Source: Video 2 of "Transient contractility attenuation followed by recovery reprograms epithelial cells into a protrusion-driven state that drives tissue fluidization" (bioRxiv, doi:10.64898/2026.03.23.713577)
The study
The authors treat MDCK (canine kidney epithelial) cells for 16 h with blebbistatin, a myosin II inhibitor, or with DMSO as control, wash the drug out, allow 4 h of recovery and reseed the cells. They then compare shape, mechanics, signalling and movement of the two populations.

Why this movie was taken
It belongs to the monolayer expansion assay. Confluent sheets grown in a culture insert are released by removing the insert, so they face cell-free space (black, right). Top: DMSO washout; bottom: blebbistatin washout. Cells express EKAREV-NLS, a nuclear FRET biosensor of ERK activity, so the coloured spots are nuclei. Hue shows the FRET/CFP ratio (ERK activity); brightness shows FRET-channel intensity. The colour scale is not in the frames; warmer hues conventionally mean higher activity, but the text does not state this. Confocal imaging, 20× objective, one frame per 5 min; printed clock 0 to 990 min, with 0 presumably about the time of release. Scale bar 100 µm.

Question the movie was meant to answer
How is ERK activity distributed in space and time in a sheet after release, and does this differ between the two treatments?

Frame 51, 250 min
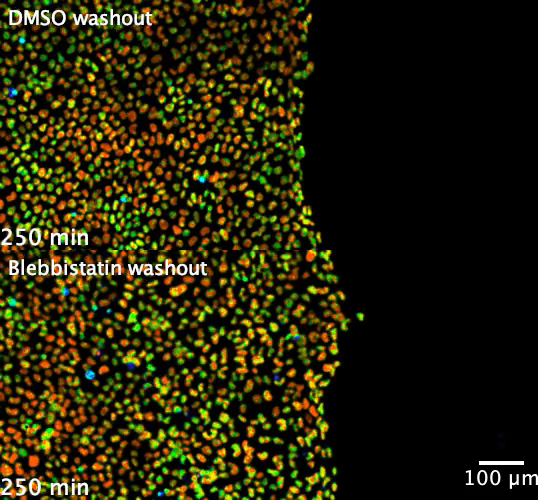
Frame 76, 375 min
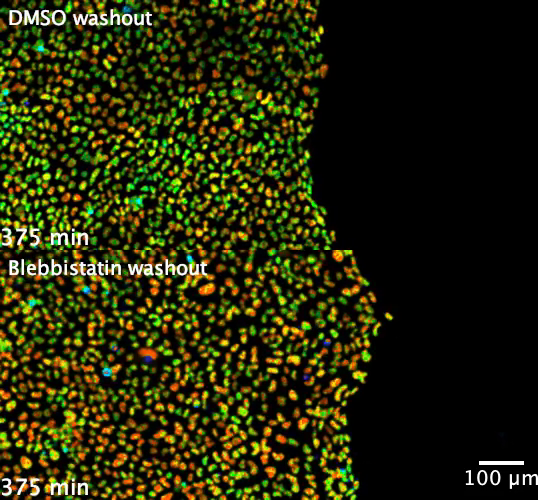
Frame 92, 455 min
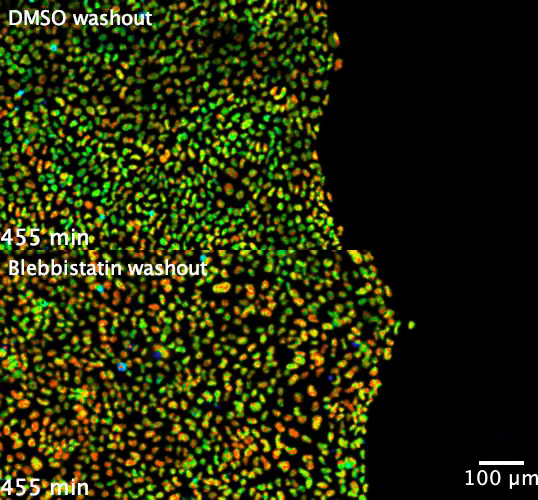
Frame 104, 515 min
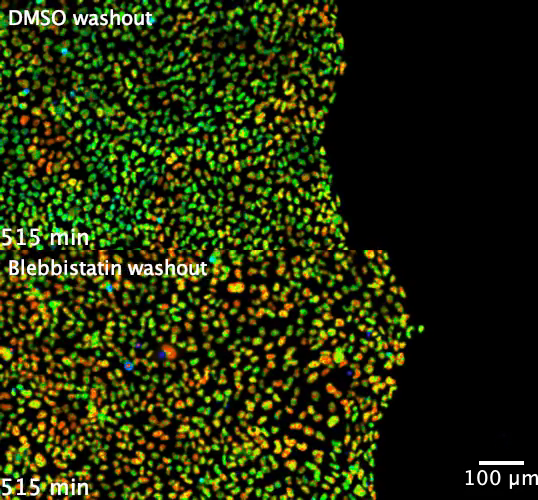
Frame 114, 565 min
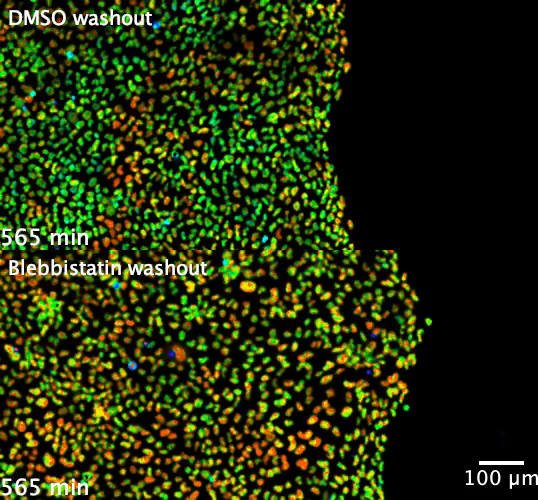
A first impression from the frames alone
The sheet without repeated ERK waves expands about twice as far as the sheet with them. Seen: the blebbistatin-washout margin advances roughly 415-520 µm by 990 min, against 220-260 µm in the control. Only the control shows repeated inward ERK crests (from about 480 min). After its single early front, the washout sheet has broad, intermediate-to-high, patchy activity. Established: in MDCK sheets ERK waves are thought to orient migration toward the gap. Inference: a tonic ERK state together with a sheet-wide velocity gradient may support faster expansion than a pulsed state, or expansion here may be set by spreading and adhesion, with ERK only reporting it.

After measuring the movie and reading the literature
Faster sheet stretches; speed gap precedes ERK waves
In this one pair of kidney-cell sheets, the sheet recovering from blebbistatin advanced about twice as far as its control, but it was faster in all 16 hours, including the hours before the control's strong repeated ERK waves, so missing waves alone do not explain the difference.

Limits first. There is one sheet per condition. No movie tests cause in an expanding sheet, and nothing compares pulsed with tonic ERK at equal mean. Video 1 shows the same two sheets.

What is there. The washout sheet advanced 464 µm in 990 min and the control 238 µm, 28.3 against 14.4 µm/h over 2-14 h. It was faster in 16 of 16 hours, and in 5 of 6 bands before 250 min and 6 of 6 later. Strong inward ERK crests occur only in the control, from about 480 min. Washout inward power is 51-fold lower, with a weak inward bias left.

Do missing waves explain the speed? In this pair, the simple version fails. The gap averages 14.3 µm/h in the first eight hours and 13.8 in the second, and the control margin speeds up, 12.8 to 16.3 µm/h, once its waves run. Weaker directed activity does exist in the control at 250-480 min, and earlier times were not tested for waves. Warmth alone is not enough either: the control is warmest at 80-180 min while slow.

What differs is use of space. Nuclei rose x1.63 in the control and x1.43 after washout, while density rose in one and fell in the other. Area per nucleus rose in 3 of 3 washout bands and fell in 3 of 3 control bands. This is uneven: one washout band changed late, and the front 200 µm hardly thinned. Inflow and division are not separated.

ERK still matters. In the paper's confluent sheets, MEK inhibition removes the washout speed advantage (Fig 5C,D), and HGFR inhibition lowers ERK and speed (Video 5). So a sustained ERK level may be required, though not shown sufficient. Video 7 goes against faster washout cells before drug, possibly through drift.

The paper reports faster margins, waves in control only, sustained ERK and larger strain. It states 35%; its own kymographs and this movie show near twofold because the displayed control is slower than 3 of 3 plotted controls. Front-cell path speed gives 1.42, one possible reason; no definition was found.

Nearest outside paper: HGF-treated MDCK islands expand faster by cell area, with straight tracks (PMC5379206). In EGFR-ligand knockouts wave loss goes with less migration (PMC8548211). What remains new is a timing caution from one pair and a mismatch between panels. The finding is real but already in the source paper.

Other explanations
1. Tonic ERK level, held up by HGFR, supplies the speed. Not exclusive with the best explanation. For: MEK and HGFR inhibition remove much of the advantage in confluent sheets (Video 5). Against: the control is warm yet slow at 80-180 min, hourly warmth does not track speed. Necessary, about 0.7; sufficient, about 0.1.
2. Loss of waves itself gives the speed. For: the two go together; weak control directed activity exists at 250-480 min and was untested before 250 min, so waves are not excluded there. Against: the gap does not grow when strong waves begin and the control does not slow; EGFR-ligand knockout loses waves with less migration (PMC8548211). About 0.08.
3. Initial density or pressure. For: washout interior denser at the start, 2158 vs 1700 per mm2 at 400-600 µm. Against: similar near-margin density (1612 vs 1675), deep cells nearly still while the margin moves at about 30 µm/h, matched-density data. About 0.1.
4. Proliferation. Against: fewer added nuclei in washout. About 0.02.
5. Unusual control, affecting size not sign. The control, 14.4 µm/h, is below 3 of 3 Fig 3C control points (about 22-23, read by eye); washout 28.3 is near its three (about 30). Alternatively Fig 3C may be a path speed: front nuclei total speed 24.5 vs 34.9 µm/h at 5-min lag, ratio 1.42, against printed 1.35; at 60-min lag the ratio is 1.56. No definition found. Undecided.
6. Display or scale artefact. Same bar, two renderings of the same sheets agree. About 0.01.

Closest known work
Source preprint (opened): reports the main result; only the timing, area budget and Fig 3C mismatch are extra.
Nearest outside paper, PMC5379206 (opened): HGF makes released MDCK islands expand much faster with straighter tracks; area gain follows cell area better than cell number. Same pattern; differs in added HGF, no ERK imaging, no blebbistatin. The area budget here is thus a new case of that pattern.
PMC8548211 (opened): MDCK release assay with ERK biosensor; loss of all four EGFR ligands suppresses waves and impairs migration. Opposite sign; basal ERK is also lower there.
PMC5990758 (opened): MDCK velocity rises with cell radius; Arp2/3 inhibition slows cells and weakens velocity waves. No ERK.
PMC7498264, PMC13494834, PMC13290391, PMC13404738: openings only, neighbouring topics.
No closer paper for transient blebbistatin with ERK was found.

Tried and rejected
Comparable hidden waves in washout: rejected, inward power 51-fold lower at 480-720 min, with a weak bias left; the same measure finds the visible control waves. Steady velocity gradient: rejected, flat late profile. Video 1 as a replicate: rejected. My earlier view that ERK merely runs in parallel: withdrawn after Fig 5C,D. Video 7: measured and opposite in sign before drug; washout speed also rose after CK-666 in my tracking (22.0 to 25.9 µm/h), against Fig 5R; drift not excluded, so not used but counted. Simple ERK-level to margin-speed link: not seen. Videos 3, 6, 8, 9 not opened.

